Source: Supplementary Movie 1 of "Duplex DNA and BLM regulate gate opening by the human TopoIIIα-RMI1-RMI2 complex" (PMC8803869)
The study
The authors use dual-trap optical tweezers with wide-field fluorescence microscopy on single DNA molecules, with purified proteins and no cells, to test how the human topoisomerase complex TRR (TopoIIIα-RMI1-RMI2) opens a gate in single-stranded (ss) DNA and handles a second DNA molecule (T-DNA).

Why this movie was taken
It belongs to the tests of how long double-stranded (ds) DNA interacts with TRR-coated ssDNA. One lambda-phage ssDNA molecule coated with TRR is held between two optically trapped microspheres (4.6 µm beads, left and right). Here the surrounding solution contains both the long dsDNA molecules and the intercalator dye (SYBR Gold); in the main experiments the dye was in a separate channel. Single panel, greyscale: brightness is intercalator fluorescence, which reports stained DNA. TRR itself is not shown in this channel. There are 49 frames; no clock or scale bar is printed, and the frame interval and pixel size are not known.

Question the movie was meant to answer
When dsDNA and dye are present together, does dsDNA associate with the TRR-coated ssDNA, where along it, and how does the signal behave over time?

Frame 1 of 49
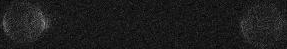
The tether is a single strand of lambda DNA coated with TRR and held between two trapped beads, with long duplex DNA and SYBR Gold free in the surrounding solution. TopoIIIα is a type IA topoisomerase. From other work, it cuts one single strand, keeps the 5′ end covalently bound and the 3′ end noncovalently bound, and opens a protein-bridged gate that a second DNA can enter before the strand is resealed; RMI1 stabilizes the open state, and with BLM the complex dissolves double Holliday junctions (PMC12849704). TRR has negligible affinity for duplex DNA itself (same source), so the experiment asks whether the TRR-coated single strand nevertheless captures duplex, a candidate T-DNA, and where.

Binding cannot be judged at this moment. The gap between the beads shows no line or spot, but the dye-containing solution is just as dark, so the dye may not be excited yet, or may not have arrived. Only faint bead outlines show, slightly brighter on the left bead's inward face. Scaled to the 4.6 µm beads, the gap is roughly 24 µm, longer than lambda duplex's normal contour (about 16 µm) but within reach of stretched ssDNA. TRR is unlabelled here, so its coating is known only from the preparation.

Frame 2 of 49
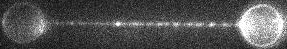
Stained DNA already lies along most of the TRR-coated strand when it first becomes visible. A beaded line joins the beads, and the beads and the dye-filled solution brighten in the same interval, so excitation coming on is the likelier reason for the sudden appearance and the moment of binding was probably not recorded. The signal is uneven, with a dominant focus a little over a third of the way from the left bead, a denser row of weaker foci from there to the right bead, and only a faint trace on the left. This fits duplex captured at several points by the coated strand, with the brightest focus perhaps a compact, coiled duplex. SYBR Gold staining of ssDNA or its hairpins could contribute, especially to the faint continuous line.

The right bead, brightest on its inward face, carries far more stained DNA than the left, perhaps through local capture or uneven delivery. Bead spacing is unchanged, and gate opening cannot be read from this signal.

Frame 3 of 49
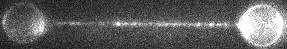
The amount of stained DNA on the TRR-coated strand has hardly changed; its arrangement has. The solution and both beads brighten further, the solution by about a third above its dark level, while the tether gains only about 6%, so this interval is better explained by excitation reaching its full level than by more duplex binding. Duplex may still be exchanging, but a net gain is not shown.

The dominant focus stays in place and stands out less from its neighbours, consistent with an anchored contact. Several weaker foci on the right two-thirds blur into a more continuous band while others sharpen nearer the right bead, and the stained stretch near the left bead is stronger. Changes this local cannot come from illumination alone. They fit duplex contacts forming and breaking, though coiling of bound duplex and noise over one interval could look similar. The right bead remains the most heavily stained structure. The tether remains intact at the same bead separation.

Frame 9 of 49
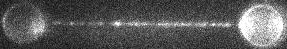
Stained DNA stays at a steady total on the strand while the individual patches turn over. The dominant focus holds its place throughout, and a weaker focus near the left bead recurs at one site, so those two positions stay occupied, although TRR contacts cannot be seen directly.

On the right two-thirds, bright patches gather, fade and reappear elsewhere from frame to frame, all on the tether line, and a given arrangement is largely lost within two frames. The authors report that with dye present most duplexes dissociate within about a second-scale time and that loss is quickly followed by new binding from solution. A steady total with short-lived patches fits that balance of capture and release. Bound duplex coiling between contacts, or fluctuating dye on ssDNA hairpins, could also contribute, because single molecules cannot be followed here. The patches show no consistent direction, so sliding is not supported.

The right bead remains heavily stained, and the tether stays intact at unchanged spacing.

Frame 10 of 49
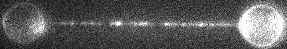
Duplex contacts on the TRR-coated strand keep changing, with no clear net gain or loss. The dominant focus still holds its site a little over a third of the way along. To its right, signal has gathered into separate clusters, and a stretch between two of them is only weakly stained. Duplex there has probably let go and not yet been replaced, or has bunched around neighbouring contacts; changing dye occupancy or noise over one interval could look similar.

The weaker focus near the left bead is now part of a short, faint stretch at the same position, so that site is still occupied but much less strongly than the dominant one.

The dark gap is not a broken strand, since stained DNA continues in a straight line on both sides of it. Nor is it a TRR gate: a gate spans a single enzyme, far below what this image resolves. The right bead is perhaps slightly brighter, but the change is small.

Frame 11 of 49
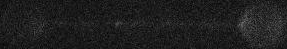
The stained DNA has probably not left the strand; less of its fluorescence is being excited or recorded. The tether, both beads and the surrounding solution all fall to about an eighth of their previous signal within one interval. Duplex release would darken the tether selectively, and dye washout or bleaching would be unlikely to lower bound DNA, beads and dye in solution by the same fraction. A shutter closing or reduced excitation part-way through the exposure is the simplest explanation.

The dominant focus is still detectable at the same site a little over a third of the way along, with a trace of signal on the line to its right and a brighter right bead. The strongest site is therefore still occupied, at unchanged bead spacing. The weaker clusters are too close to noise to judge binding or release.

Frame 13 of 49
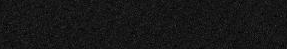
The state of the captured DNA cannot be read over this interval. By frame 12 the tether, the dominant focus, both beads and the stained solution have all fallen into featureless camera noise, and they stay there in frame 13. Duplex release or a broken strand could darken the tether but would not also hide the heavily stained right bead and the dye in solution. Excitation has therefore most likely been switched off, with frame 11 catching the transition, which strengthens the shutter reading over dye washout.

The TRR-coated strand and its duplex probably go on interacting unseen, and even tether breakage would go unnoticed here. A dark period may be deliberate: in other work, exciting intercalated dye bleaches it and can nick DNA.

If light returns, a dominant focus at its old site would favour persistent attachment, whereas a changed pattern would mean rearrangement or exchange in the dark.

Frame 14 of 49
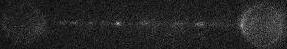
The TRR-coated strand again carries stained DNA after the dark period. Foci reappear in a line between the beads, with the dominant one at its old site a little over a third of the way from the left bead. Lost excitation, not lasting duplex release, therefore explains the darkness, and the strand remains continuous at the same bead spacing. The dominant site is occupied before and after, either by the same DNA or by duplex that rebound there from solution while unseen.

The rest of the strand carries separate clusters rather than a continuous band. One lies about four-fifths of the way along, and weaker ones lie near the left bead and mid-tether. This need not mean that duplex bunched in the dark: every structure is at only about a fifth of full signal, so thinly stained stretches fall into noise and a shorter effective exposure would blur moving DNA less. Stained ssDNA hairpins could contribute.

The right bead is again more heavily stained than the left. Overall brightness cannot show whether DNA was gained or lost in the dark.

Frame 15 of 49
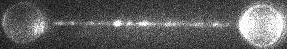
The stained duplex has not suddenly loaded here. Full excitation has returned, because the tether, both beads and the solution all brighten together within one interval, so frame 14 was the transition, mirroring frame 11. The total on the strand is slightly above its level before the dark period, so no lasting loss occurred. The dominant focus holds its site a little over a third of the way along, and the cluster near mid-tether and the stained stretch near the left bead also persist.

The far right is less stable. The cluster four-fifths of the way along in frame 14 no longer stands out, and a spot now lies closer to the right bead. Duplex at one contact may have dissociated while another was captured from solution nearby, or DNA may have shifted between weak contacts; the two spots cannot be linked as one moving molecule.

DNA remains most concentrated on the right bead's inward face; the left bead's inward side is also stained, more weakly. The tether is intact at unchanged spacing.

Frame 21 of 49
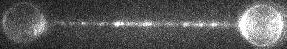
Duplex contacts on the TRR-coated strand keep turning over without detectable net loading or release. The dominant focus holds its site throughout, though it briefly stands out little from its neighbours in frame 19 and looks elongated by frame 21, so the DNA there may loosen, or neighbouring duplexes may join and leave it.

The mid-tether cluster spreads into a weaker band, then gathers again near its old site. Toward the right bead, diffuse signal resolves into three foci, one where a spot lay in frame 15 and another near the four-fifths position from frame 14. The same sites therefore fill, empty and refill, as expected if short-lived duplexes are replaced from solution at favoured parts of the coated strand; coiling of longer-bound duplex, or hairpins with fluctuating dye, could look similar. Near the left bead, a recurring weak focus fades by frame 21.

The right bead dims gradually, by nearly a tenth, while the solution changes little, which suggests bleaching of bound dye, though some DNA loss is possible. The tether remains intact.

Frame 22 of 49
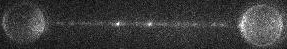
The captured duplex has probably not been lost in this interval; about half of its fluorescence is being recorded. The tether, the solution and both beads all fall to roughly half of their signal above dark, which is what an excitation change part-way through the exposure would give and what local duplex release would not.

Two sites on the TRR-coated strand stand out in this snapshot: the dominant focus at its usual place, now a point, and the mid-tether cluster, tightened toward the right end of the stretch it occupied. A shorter effective exposure would itself sharpen moving DNA, reduce clipping of the brightest focus and push weakly stained stretches into noise, so re-compaction is not established. The three foci nearer the right bead fade more than the whole, to weak traces, and some duplex may have left those sites, as short-lived contacts would. One noisy interval cannot separate that from dye fluctuation. A faint line still joins the beads at unchanged spacing, so there is no sign of tether breakage.

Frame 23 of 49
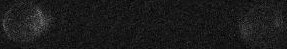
The captured DNA cannot be followed across this interval, and its disappearance is not by itself evidence of release. Both foci and the faint line vanish together while the solution falls to near its dark level and the right bead almost to background. Duplex release or tether breakage could empty the gap but would not darken the solution, so excitation of the dye has most likely been lost, completing the change that halved every signal in frame 22.

Unlike the dark period of frames 12 and 13, both beads keep a faint outline, the left more than the right and brightest on its inward face. Some other light or bead scatter probably reveals them, because stained DNA on the heavily loaded right bead should otherwise remain the stronger signal. Frame 1 had the same combination of faint beads, a dark solution and a dark tether.

Unchanged bead spacing is weak evidence of an intact strand, because the traps would hold the beads after a break. A line of foci returning would argue against breakage, but free duplex in solution could refill any sites that emptied.

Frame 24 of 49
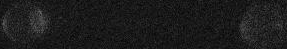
The captured duplex remains unreadable, and this interval adds no evidence of rebinding or of DNA leaving. The TRR-coated strand shows no focus or line above noise, including at the dominant site a little over a third of the way along, even though both beads remain faintly outlined at the same spacing. The left bead is still the brighter, mainly on its inward face, and small differences in its texture are within noise.

Because the beads stay visible for a second frame, this is not the complete blackout of frames 12 and 13. Part of the bead signal may be scatter or bead fluorescence under other light rather than stained DNA. Lost dye excitation explains the dark solution best, but the dark tether leaves duplex release or strand breakage untested. Foci returning along the line would argue against breakage; with free duplex present, they could not by themselves show that the same molecules had stayed.

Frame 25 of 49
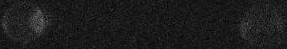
The captured duplex stays unreadable, and the system has not visibly changed: the TRR-coated strand shows no focus or line above noise, at the dominant contact or anywhere else, and the beads keep their outlines and spacing. The left bead is still brightest on its inward face, with differences from frame 24 no larger than flicker.

The steadiness is mildly informative. After the abrupt loss at frame 23, the remaining bead signal has held across three frames instead of decaying, so continuing bleaching or slow dye loss from the beads is not apparent. The complex is more likely being viewed under a constant condition, either weak, uneven excitation or surroundings with little free dye. This state resembles frame 1, which also had visible beads and a dark tether. Duplex may remain bound below detection, but release or strand breakage is still not excluded, and no gate activity can be inferred.

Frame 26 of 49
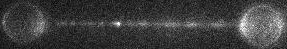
Stained DNA is again seen along the TRR-coated strand. The dominant focus returns at its old site a little over a third of the way along, compact as in frame 22, with a row of weaker clusters from there to the right bead and weaker signal near the left bead. This argues against strand breakage and lasting release in frames 23 to 25. The dominant site either kept its DNA or was refilled from solution, and a fixed stained ssDNA hairpin could also contribute.

The tether, the solution and both beads brighten in one interval, each to roughly half of the signal seen before the loss. Excitation returning part-way through the exposure fits better than sudden rebinding, which would not light the solution or the beads. The left bead rises less in relative terms because it was already faintly visible without dye excitation, so part of its signal is probably not stained DNA.

The same dark-to-stained change opened the movie, again with the solution brightening together with the tether, which supports reading both as illumination rather than loading.

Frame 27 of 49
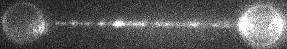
Stained duplex still occupies the TRR-coated strand at the sites seen in frame 26, and full excitation has now returned. The tether, solution and both beads brighten by similar factors, so frame 26 was partway through the change, as frame 14 was, and the strand's total is back at the level it had before the signal loss. Further duplex capture is therefore not needed to explain the rise.

The dominant focus holds its site and looks broader, which a longer effective exposure and a brighter, partly saturated image would give without any loosening of DNA. A smaller focus just to its left and one about three-quarters of the way along also persist. The strand near the left bead now shows a stained stretch with its own focus, no longer hidden by weak light. Between the mid-tether and the right-hand focus, weak patches differ slightly, too little to claim movement. The nearly continuous line supports an intact tether.

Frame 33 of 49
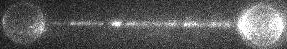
Stained DNA stays at a steady total on the TRR-coated strand while most contacts turn over. The dominant focus persists in every frame and tightens from its broad shape in frame 27. Its centre also creeps slightly toward the left bead, by about a quarter of a micrometre at most, so slow slippage or uneven coiling is possible, but the shift is near the optical resolution.

The cluster three-quarters of the way along nearly disappears by frame 30, then gathers again near the same site. Duplex there has probably dissociated and been replaced from solution, as the authors describe for most duplexes when dye is present; DNA re-coiling about a lasting contact, or fluctuating dye on ssDNA hairpins, could look alike. A weak focus near the left bead recurs at one position until it merges into a short band in frame 33, so that site is occupied far more reliably than the right-hand clusters.

The right bead shows no sustained dimming, so progressive bleaching is not evident here. The tether appears intact; gate activity remains unresolved.

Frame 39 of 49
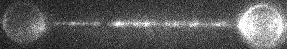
Stained DNA stays at a roughly steady total, and its weaker patches come and go at recurring sites rather than travelling along the TRR-coated strand. The dominant focus persists in every frame and moves slightly back toward the right bead, undoing the leftward creep by frame 33, so that was probably jitter or re-coiling rather than slow slippage.

The short band near the left bead breaks into weak, separate foci, clearest in frames 37 and 38, then merges into a faint line. Its leftmost persistent focus keeps its site. A stretch just left of the dominant focus stays comparatively poor in signal, perhaps with few contacts.

On the right two-thirds, brightness alternates between neighbouring patches, and an arrangement is mostly lost within one or two frames. The stretch nearest the right bead fades, partly recovers, and regains a focus by frame 39. Brief duplex binding followed by replacement from solution explains this well; local coiling or dye fluctuation on ssDNA hairpins remains possible. The right bead and solution change little, so illumination is not driving these local changes.

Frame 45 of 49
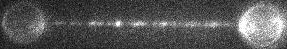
Short-lived duplex contacts continue around a site that stays occupied. The dominant focus separates from the band to its right and is compact and most prominent in frames 41 to 43, partly because its neighbours weaken. It then shrinks somewhat at an unchanged site, so DNA may coil and relax there, or additional duplex may join and leave.

To its right, neighbouring patches trade brightness around recurring positions with no consistent direction, which argues against sliding and fits release and fresh capture. To its left, a focus that recurs through frame 44 is barely detectable in frame 45, when a stronger cluster appears between it and the dominant focus. One duplex may have left and another bound, but a shift of the same DNA, re-coiling or dye flicker on ssDNA hairpins cannot be excluded from one frame. The signal-poor stretch left of the dominant focus also fills briefly in frame 40, so it can bind DNA.

Steady right-bead and solution signals make an illumination change unlikely. The tether appears intact; this signal cannot show whether TRR gates open or duplex passes through.

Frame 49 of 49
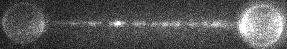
The strand ends the movie still carrying stained duplex at its favoured sites, with individual contacts still coming and going. The dominant focus holds its site in all five frames and broadens slightly by frame 49, within its usual fluctuation. A weaker focus nearly seven-eighths of the way to the right bead also persists, so not every secondary contact is lost within a frame or two.

Just right of the dominant focus, the brightest part of the patch shifts rightward in frame 46, then returns and dims, without a lasting direction. The left-hand focus that nearly vanished in frame 45 is back in frame 46 and fades again by frame 49, consistent with a site that empties and refills from solution.

The strand's total is now about a tenth below its level after excitation returned, a larger drop than in the solution. Slow bleaching, fewer bound duplexes or gradual loss of binding sites could each cause that. The movie supports continuing association through repeated contacts, but dye on ssDNA hairpins remains possible, and neither gate opening nor duplex passage is resolved.

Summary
TRR coats a single lambda ssDNA strand. From other work, its TopoIIIα subunit cuts one strand and holds the ends as a protein-bridged gate, and TRR has negligible affinity for duplex itself (PMC12849704). This movie tests whether duplex from solution associates with the coated strand when dye is present.

The strand appears already stained in frame 2. The solution and beads brighten with it, so the onset is an illumination change and the binding step was not recorded. In frames 3–10, 15–21 and 27–49 the total stained DNA is roughly steady, ending about a tenth lower, while most patches lose their arrangement within one or two frames. Steady total with rapid local turnover fits what the authors report: most duplexes dissociate within a second-scale time and are quickly replaced from solution. One dominant focus, a little over a third of the way from the left bead, is present in every fully lit frame. Signal is lost in frames 12–13 and 23–25, with uniformly dimmed transitions at 11, 14, 22 and 26, so these are excitation changes. TRR, gate opening and duplex passage are not visible.

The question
Largely answered. Stained DNA associates along most of the TRR-coated strand (frames 2–10, 14–22, 26–49), most strongly at the dominant focus (frames 16, 28, 42), with a weaker recurrent focus near the left bead and more clusters to the right. The association persists as a population, but individual contacts appear short-lived and show no consistent sliding. With dye present, the interaction is therefore dynamic rather than stable.

Three things stay unclear. Duplexes cannot be followed one by one, so exchange is not separated directly from re-coiling of bound DNA. SYBR Gold on ssDNA hairpins could produce some foci, and no control without dsDNA or TRR is shown. The frame interval is unknown, so no lifetimes follow from the movie alone.

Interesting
1. Total signal is steady although the weaker patches change within one or two frames. Duplex probably binds, leaves and is replaced. SYBR Gold lengthens and unwinds DNA (PMC8136779), which may weaken TRR's hold on the duplex. Fairly sure of the turnover, unsure of how dye causes it. Test: wash out free duplex while keeping dye, and titrate the dye with a covalently labelled duplex.

2. The dominant focus keeps its site through both signal losses, and a weaker one near the left bead recurs in nearly every lit frame. A minority of duplexes may be stably held or catenated through a TRR gate, or a sequence or stained hairpin may favour that site. Persistence: sure; cause: unsure. Test: compare oriented tethers, challenge with high salt, use cleavage-dead TopoIIIα, and omit dsDNA.

3. The right bead is much more heavily stained than the left (frames 16, 27, 49). TRR or ssDNA there may gather duplex, or flow may favour that side. Sure of the asymmetry, not its cause. Test: swap the tether's orientation, reverse flow, and image bare beads with dye and dsDNA.

